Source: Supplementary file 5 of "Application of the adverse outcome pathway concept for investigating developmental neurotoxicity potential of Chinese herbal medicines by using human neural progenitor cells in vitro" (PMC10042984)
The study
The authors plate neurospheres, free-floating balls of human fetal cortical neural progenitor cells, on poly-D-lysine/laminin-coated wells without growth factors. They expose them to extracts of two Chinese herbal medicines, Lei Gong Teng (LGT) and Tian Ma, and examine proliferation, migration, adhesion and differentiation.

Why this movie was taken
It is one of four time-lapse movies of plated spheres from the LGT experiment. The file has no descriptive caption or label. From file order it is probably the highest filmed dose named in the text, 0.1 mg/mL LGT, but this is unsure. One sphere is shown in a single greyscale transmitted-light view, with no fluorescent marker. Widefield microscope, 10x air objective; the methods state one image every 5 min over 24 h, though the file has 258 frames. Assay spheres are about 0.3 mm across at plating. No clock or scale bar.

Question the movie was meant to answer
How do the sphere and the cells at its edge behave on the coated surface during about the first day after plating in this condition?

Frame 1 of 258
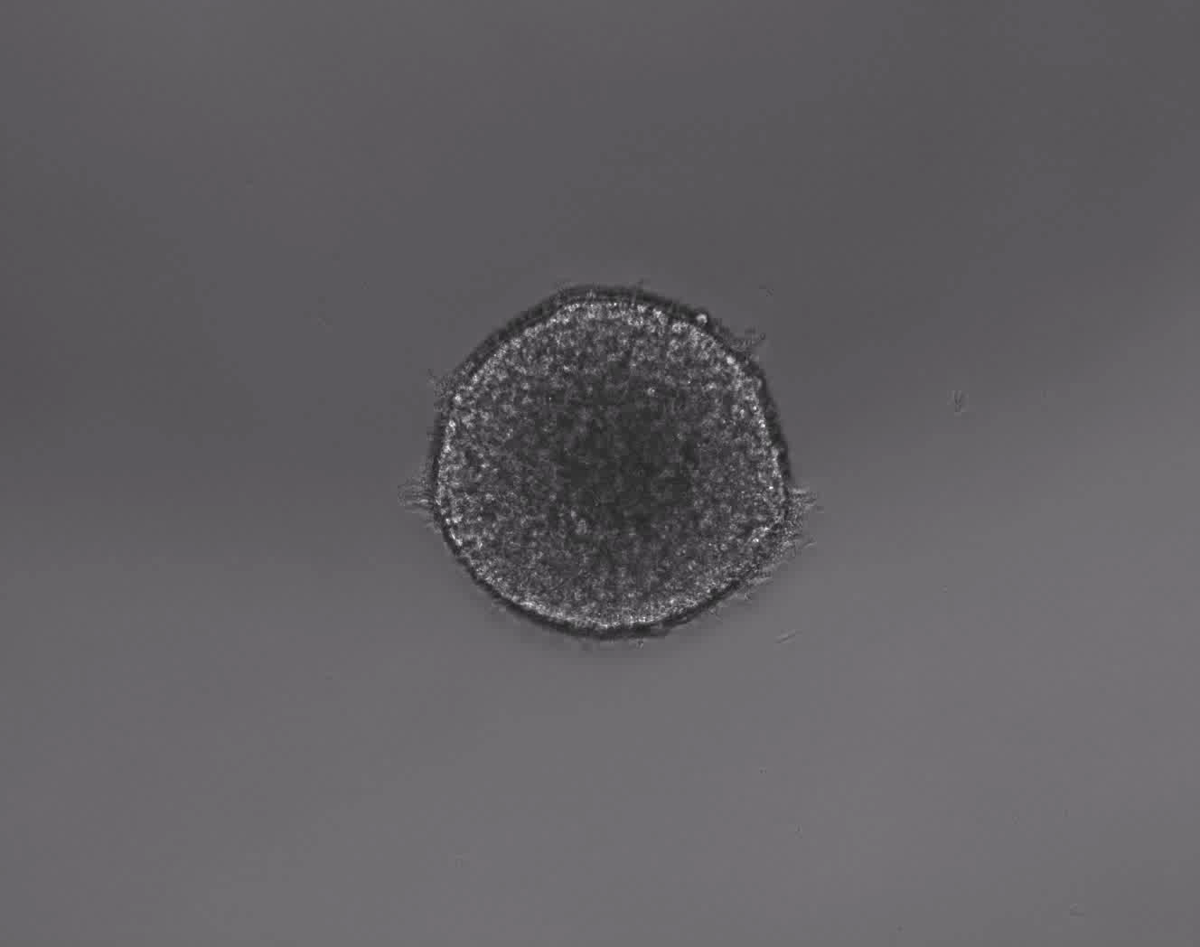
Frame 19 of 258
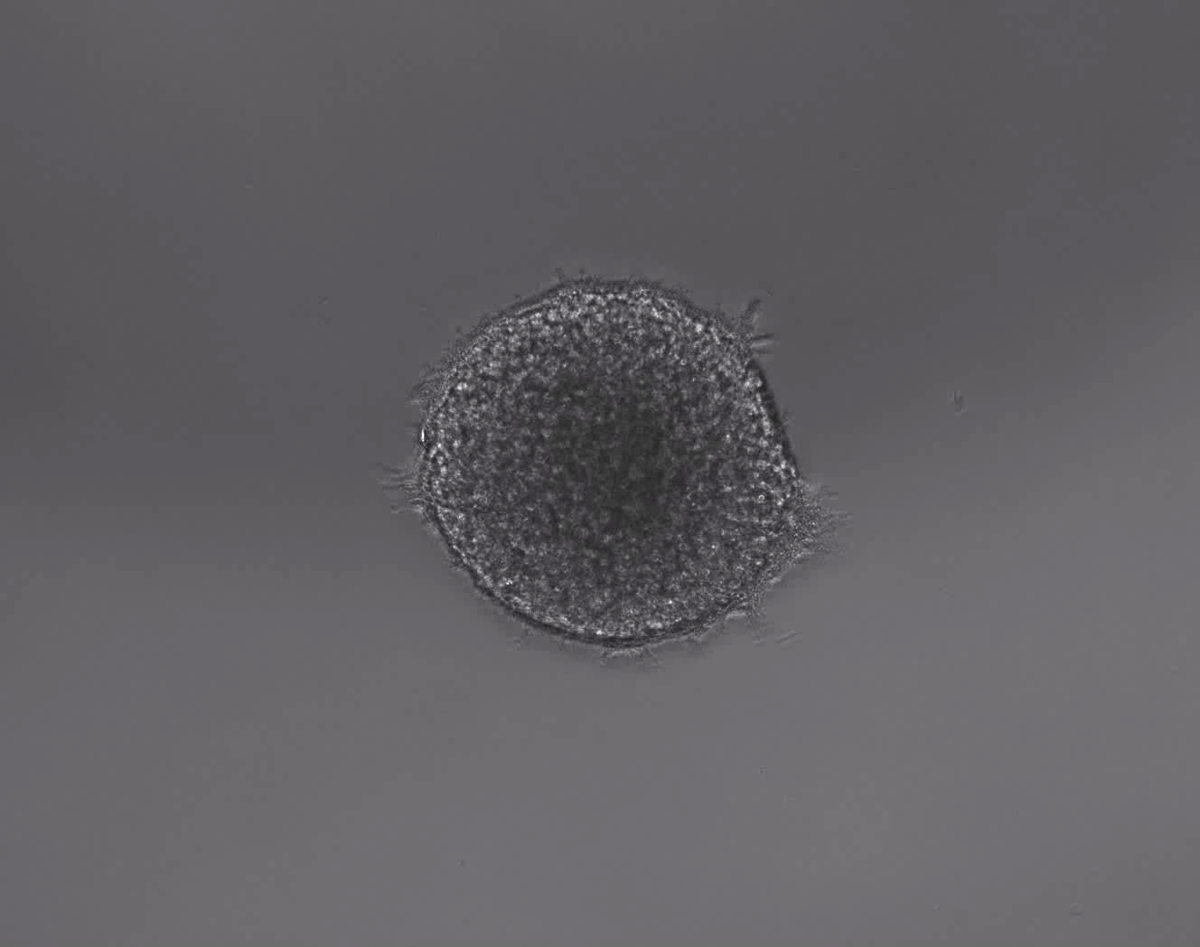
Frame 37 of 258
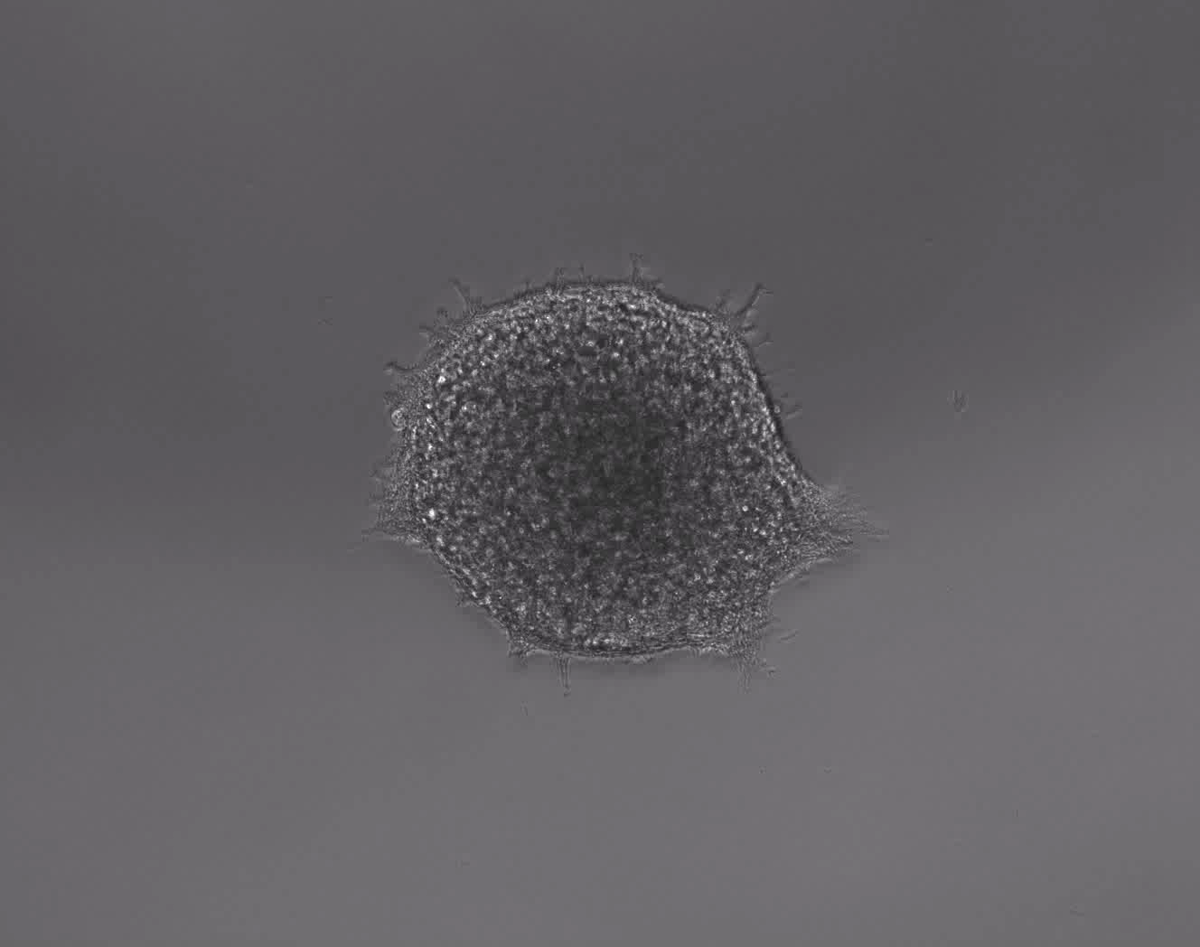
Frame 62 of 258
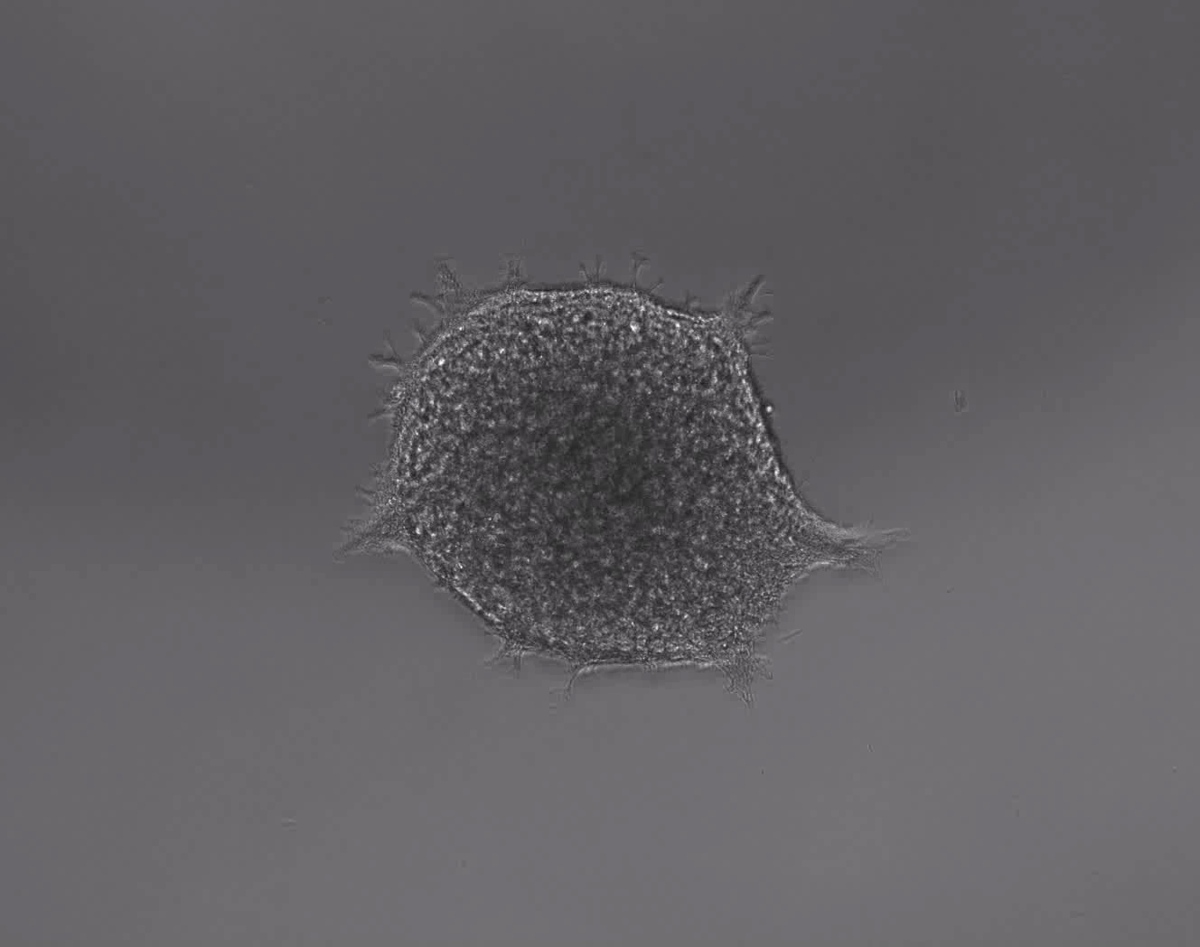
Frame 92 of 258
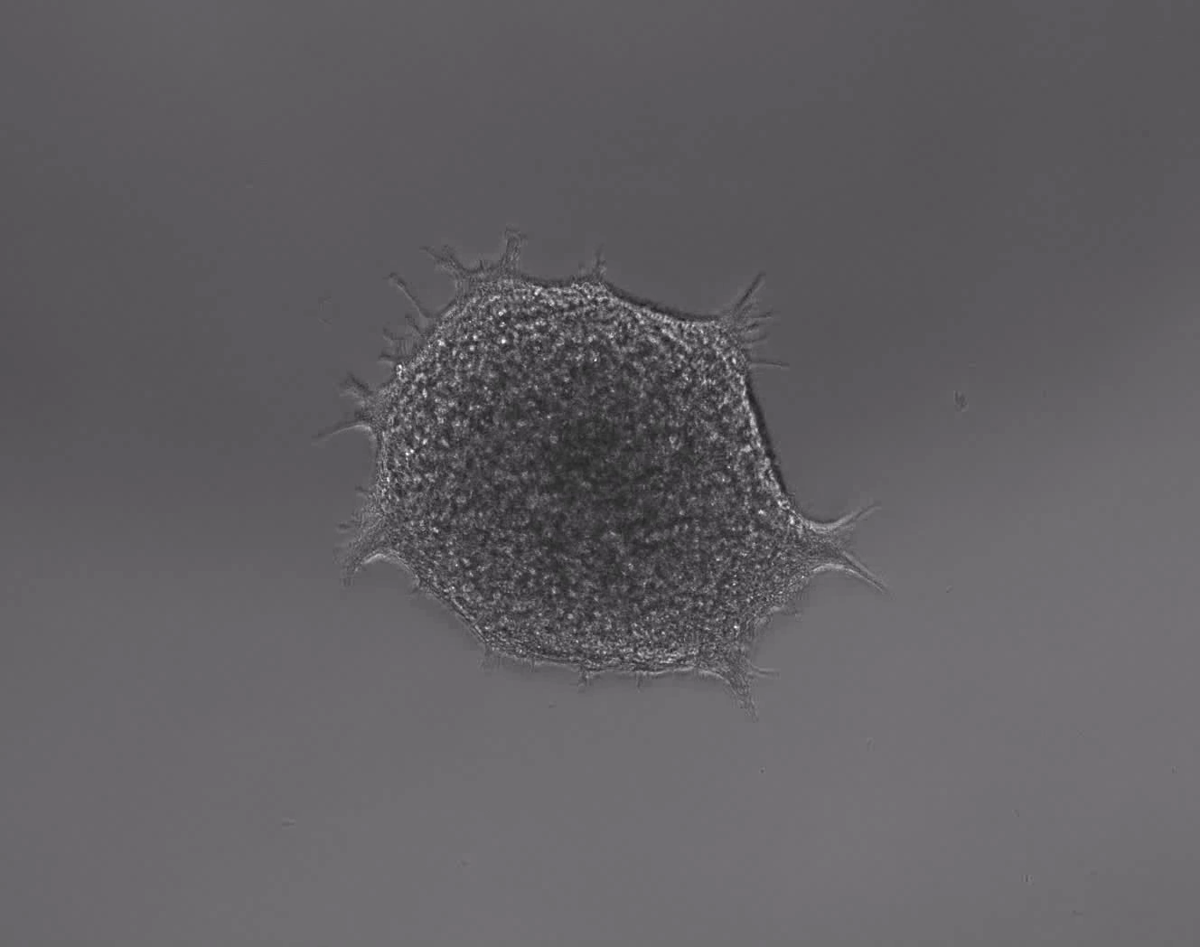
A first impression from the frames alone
The endpoint looks like a sphere that never attached, although it attached and spread for hours. Seen: the last frame shows a compact round ball of nearly the same diameter as the first, with only short bristles and one small tuft. In between, the rim anchored, pulled the mass into a many-cornered shape and spread it by about a third in area. Inference: an assay scored only at the end would record absent adhesion or migration. The actual behaviour is working early adhesion followed by late failure, which is a different key event in an adverse outcome pathway. The near-identical final diameter also suggests little net growth over the recording, although height is not visible.

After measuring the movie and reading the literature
A brain-cell ball attaches, spreads, then lets go
One ball of human brain progenitor cells, probably in a high dose of a herbal extract, gripped the dish and spread for hours, then lost its grip patch by patch and rounded up to about its starting size, so a picture at the end alone would suggest it had never attached.

What is missing comes first: one sphere, no dose label, no replicate, no marker of death or tension. Cause and frequency are untested.

The first reader's observation holds for that sphere. It touches down, anchors at its rim, is drawn into a cornered shape and covers 40% more area by frame 80. It then rounds back to its starting size: outline diameter 391.5 px at frame 1 and 391.4 px at frame 258, or within about 2% by an independent rim measure. Frame 1 already shows bristles and frame 258 keeps one small tuft, so the ends are 'barely attached' rather than 'unattached'.

The return is stepwise. Five of five large anchor regions let go abruptly: upper right at frame 95, top at 116, lower right at 122, right at 125-126, left at 226-227. After the last, the centre moves 44 px in five frames while debris beside it on the dish stays still. That rules out a stage jump. It looks like recoil of a cohesive body held by too few points; the tension is inferred.

None of the three other movies does this. Two send out dense radial outgrowth, one a sparse, branched outgrowth with gaps, and all are still attached at the end. They are probably control and lower doses.

The interpretation is partly supported. This end frame does hide hours of attachment. Was early adhesion working? Reach is the smallest of the four, but two of the others were already well outgrown at frame 1, so their clocks are not matched. Against the movie with a similar start, this sphere gained 62% as much median edge by frame 80 (47 against 76 px), then stopped while the others went on. So early adhesion is reduced yet substantial, and failure comes late. Reduced adhesion with a delayed readout explains this without a separate key event. Net growth cannot be judged from a projection.

The paper partly has it. One sentence says cells try to attach and, when unsuccessful, migrate back into the sphere. Here no cell is seen to migrate out and return; whole anchor regions snap back. The 72 h image at 0.1 mg/mL LGT is a smooth ball in one panel and a ball with a short fringe in another. Coat pre-exposure and laminin rescue support a laminin-side cause. Low LDH argues against plain cell death, but reduced proliferation and an enriched apoptosis gene term leave it open.

Rounding after partial adhesion loss is known in single cells, with spheroids named as untested. I rate this a new case of a known kind. Deciding test: dose-labelled replicates scored at 3, 7, 12 and 24 h, with a ROCK inhibitor or extra laminin. If most spheres never spread, the late-failure reading falls.

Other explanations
1. Toxicity or declining vitality of the cells (about 20%). For: proliferation area and BrdU are reduced at 0.1 mg/mL over 72 h; 'apoptotic process' is among the enriched gene terms at 6 h in 0.1 mg/mL LGT. Against: LDH release near zero at 0.1 mg/mL; sphere-only pre-exposure migrates normally; no obvious blebbing or shedding in the frames viewed. No death marker, so not excluded.
2. A local coating defect or isolated event in one well (about 15%). For: n = 1, unlabelled file. Against: at 0.1 mg/mL and standard laminin the paper shows a round ball and mean migration of 39.4 µm. But Fig 2A(i), same nominal condition, keeps a short fringe, so the endpoint varies.
3. Mechanical disturbance or stage jump (<5%). Against: specks and debris stay fixed, and releases are spread over about 130 frames and each is local.
4. Active contraction rising late, rather than bonds weakening. Not separable here; it overlaps the best explanation. In single cells, partial loss of adhesion triggers ROCK-dependent contraction that drives further loss.
5. 'Little net growth' from the equal diameter: compatible but untested. Projected area cannot give volume, and frame 1 is already touching down.

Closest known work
Nearest is the source, PMC10042984 (opened): same movies, failed attachment stated in one sentence. Left as new: in 1 sphere, the spreading curve, the five stepwise regional releases with recoil, and the point that its end frame hides earlier attachment.
PMC10165398, Dynamics of cell rounding during detachment (opened, passages): partial loss of adhesion triggers actomyosin contraction that drives more loss and rounding. Same pattern in principle; differs in being single cells detached by Accutase or EDTA, with spheroids named as still to be tested.
PMC6137025, collective detachment of ovarian cancer cells (opened, passages): live imaging of clusters detaching spontaneously. Differs: cancer cells, no prior sphere spreading, no drug.
PMC8915868, neurosphere assay validation (opened, passages): same plating assay, migration scored at 72 or 120 h; no detachment course in the passages read.
PMC8340405, neurospheres on surfaces of different chemistry (opened, passages): no detach-after-spread course in the passages returned.
Barenys et al. 2017a on EGCG (cited by the source; not found by search, not opened) is the likely closest precedent and may already show this.

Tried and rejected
First segmentation produced no output, replaced by a check. First dark-ring radius hit its search limit, redone in a check. The common body outline of a check follows the uneven background in this movie, so neither its area nor its reach for this sphere is used; reach was re-measured from the frame-1 ring at two thresholds in a check, with the same ranking of this sphere. That test weakened my first conclusion that adhesion was plainly weak from the start. The ring fit for this sphere is poorer (85% inliers against 96-100%) because it is already bristly. The body outline of a check fails on all four movies and is discarded, so body spreading is not compared between movies. First debris test used a wrong patch, redone in a check. Stage jump, repeated frames and debris-moving flow were tested and rejected. Searches 21-24, 27 and 34-36 found no neurosphere spread-then-release time course.

